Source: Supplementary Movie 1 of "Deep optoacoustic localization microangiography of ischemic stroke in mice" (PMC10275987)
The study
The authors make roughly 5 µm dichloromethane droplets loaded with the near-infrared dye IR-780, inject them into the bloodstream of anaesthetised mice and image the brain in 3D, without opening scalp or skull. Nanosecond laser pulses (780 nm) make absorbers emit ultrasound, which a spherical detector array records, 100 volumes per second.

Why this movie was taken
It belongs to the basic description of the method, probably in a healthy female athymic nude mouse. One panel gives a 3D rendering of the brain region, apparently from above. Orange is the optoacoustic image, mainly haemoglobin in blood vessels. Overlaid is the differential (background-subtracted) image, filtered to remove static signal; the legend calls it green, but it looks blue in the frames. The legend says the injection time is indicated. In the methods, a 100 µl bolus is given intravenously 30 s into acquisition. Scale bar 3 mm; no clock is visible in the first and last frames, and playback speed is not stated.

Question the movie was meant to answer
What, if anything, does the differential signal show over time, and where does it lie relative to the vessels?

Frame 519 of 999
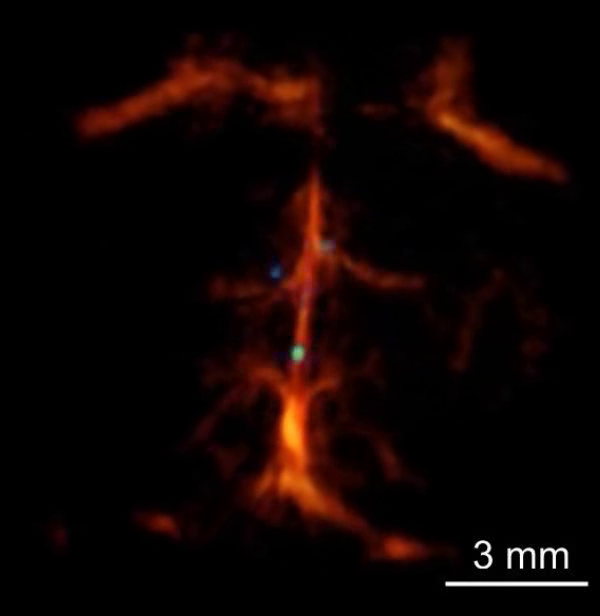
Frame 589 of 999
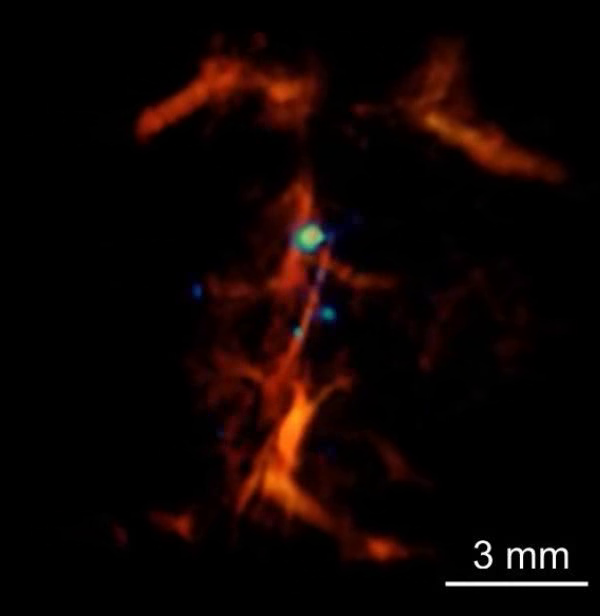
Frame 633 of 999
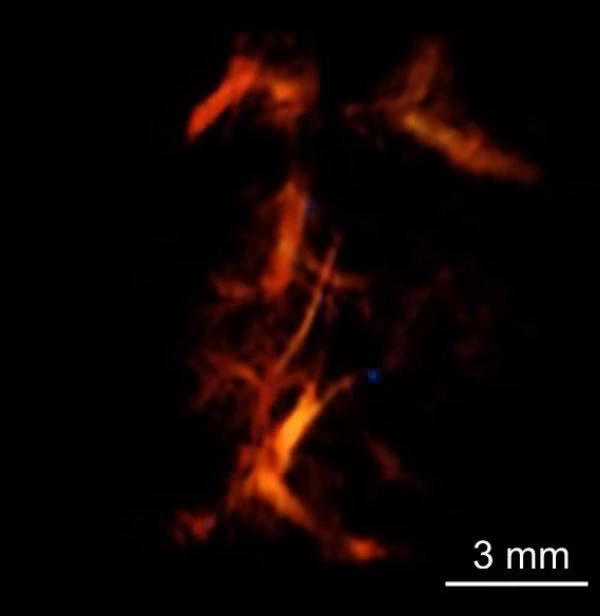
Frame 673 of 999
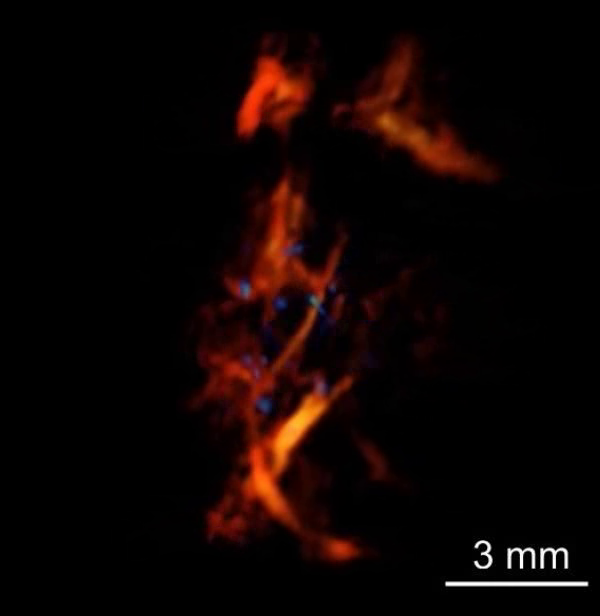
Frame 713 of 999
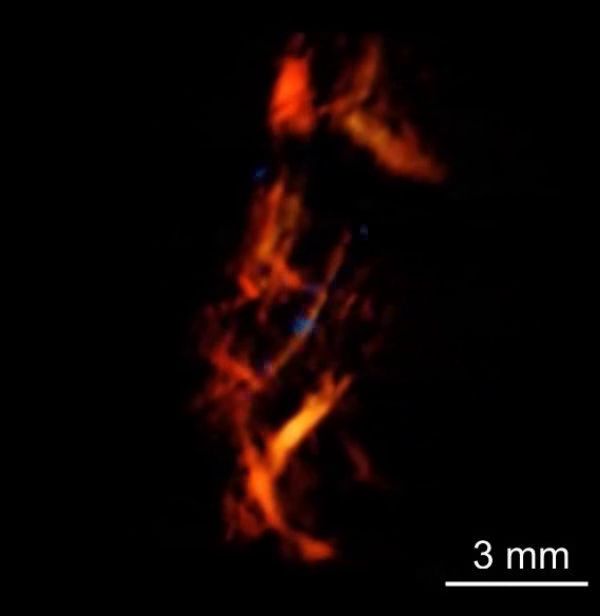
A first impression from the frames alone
A few droplets move inward like venous return, and these appear only well after outward flow begins. Seen: outward tracks begin around 203-247, whereas the medial tracks singled out in the notes are later (around 519, then 671-677, 715-723, 911-917, 963-969), some while other droplets move outward. Inference: if these vessels are veins, some droplets of about 5 µm crossed a capillary bed or a wider bypass, and the onset difference could estimate arterial-to-venous transit. The scarcity of inward tracks could also mean strong capillary retention. Their small number and the lack of a timebase make the delay tentative.

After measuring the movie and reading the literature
Droplets return inward, but the delay is unproven
In one mouse recording, dye droplets travel mostly toward the midline along two surface branches, as veins would carry them, but their lag behind outward droplets is no longer than sparse early sampling could produce.

Droplets injected into a vein should reach the brain by arteries, cross capillaries and leave by veins. The reader saw a few medially moving droplets, all late, and proposed a measurable lag. The key test, identifying veins by oxygenation in this recording, cannot be run here; the test of the lag itself came out non-significant.

Movie 2 shows the same recording in fixed dorsal and sagittal views, which allows three-dimensional tracking. The tracks are real: 61, against 9 in shuffled frames, with 17 outward and 8 inward. It is not an independent repeat.

Outward traffic looks arterial. Droplets appear deep at the midline, surface and go lateral, for example at 203-213, the route drawn in Fig. 1d.

Inward traffic is more common than reported. On two side branches, 17 of 23 events run toward the midline (left 7 of 10, right 10 of 13; p = 0.035 together), and each branch's inward count exceeds all 50 false-lag pairings. Evenly spaced runs at 515-519 and 973-977 argue against mismatched droplets. Superficial branches carrying flow to the midline are most simply veins, but that is inference. Six events run outward, the left branch alone is not significant, and its inward speeds of 29-55 mm/s exceed those of the 6-18 mm/s cortical vessels in Suppl. Fig. 11. One event named by the reader, 963-969, is better read as an outward droplet with a possible dim inward one.

Medial motion alone does not mark a vein. Of 8 strict inward tracks, 4 rise, 2 sink and 2 stay level; the sinking ones could be arteries entering cortex.

The onset is earlier than reported: inward pairs or tracks appear at 387, 403, 425 and 481, and perhaps 327. A faint medial shift at 199-205 depends on a single step and is not relied on. The branch lag of 180 frames behind the first lateral outward track (207) has permutation p = 0.12, and p = 0.15 given how few droplets are visible early; inward starts do tend later (p = 0.046). A real transit lag is allowed, not shown. If one movie frame is one acquisition frame (100 frames per second), it would be at most about 1.2-1.8 s.

Strong capillary retention is not supported: inward traffic is not scarce on these branches, and the paper reports about 1% arrest or less and flow in venules. It does not plot direction or delay in the parts read. PMC9048085 already separates arterioles from venules by flow sign. This is probably ordinary return flow in one recording.

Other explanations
(1) Sparse early sampling creates the lag. For: 71 strict detections in frames 163-330 against 214, 257 and 308 in the next windows; p = 0.12 and 0.15. Against: starts tend later, p = 0.046. Sufficient, about 0.65.
(2) The inward tracks are arterial (distal middle cerebral or collateral branches). For: 2 of 8 strict inward tracks sink; fast left-branch speeds; outward events on the same branches. Against: the left branch runs inward up to the midline vessel, and 4 of 8 inward tracks rise. About 0.25.
(3) Mismatched separate droplets. For: many two-point pairs at a two-frame stride; 963-969 ambiguous; the main step of 199-205. Against: shuffle and lag nulls, and evenly spaced three-point runs at 515-519 and 973-977. About 0.07 for the set, much higher for single pairs such as 327-331.
(4) Capillary retention explains scarcity. Against: inward traffic is not scarce on the two branches; the paper's text gives <1% arrested, with single measurements up to slightly above 1% in Fig 4c. About 0.05.
(5) The 500-frame clutter-filter blocks hide inward tracks before about 500. Against: inward events at 387-429. About 0.05.

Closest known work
PMC10275987 (source, opened): nearest. Same droplets, arterial route, capillary passage and presence in venules; it does not sort tracks by direction or give a first-passage delay.
PMC9048085 (opened, passages): ultrasound localization in mouse brain separates arterioles from venules by sign of depth flow (8.8 and -7.8 mm/s); same principle, far better sampled, microbubbles by continuous infusion rather than first arrival.
PMC13087747 (opened, passages): ultrasound and optoacoustic localization compared with a spherical array; no directional arrival analysis in the passages read.
PMC11261989 (not opened, abstract opening only): ultrasound estimates of single-capillary transit time.
Left as new: only a tally of inward and outward droplets on two branches of one recording, and a non-significant onset lag.

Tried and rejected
Blue-pixel counting in the rotating movie gave no direction. A nearest-neighbour tracker missed fast branch droplets (30 tracks of 4 or more points, 5 inward of 16 lateral), so constant-velocity triplets with a shuffle null were used. Kymographs gave leads only, as neighbouring droplets cross the strip. The raw pair count 10:2 and 8:2 suggested nearly one-way flow; one-to-one merged counting lowered it to 7:3 and 10:3, so the 'one-way' wording was dropped. The claim that inward motion precedes all outward motion (199-205) was dropped: it rests on one step, and its depth at 205 belongs to the midline droplet. P = 0.02 for first inward >= 509 is void, since inward tracks occur earlier; with the strict list >= 425 it is 0.12.

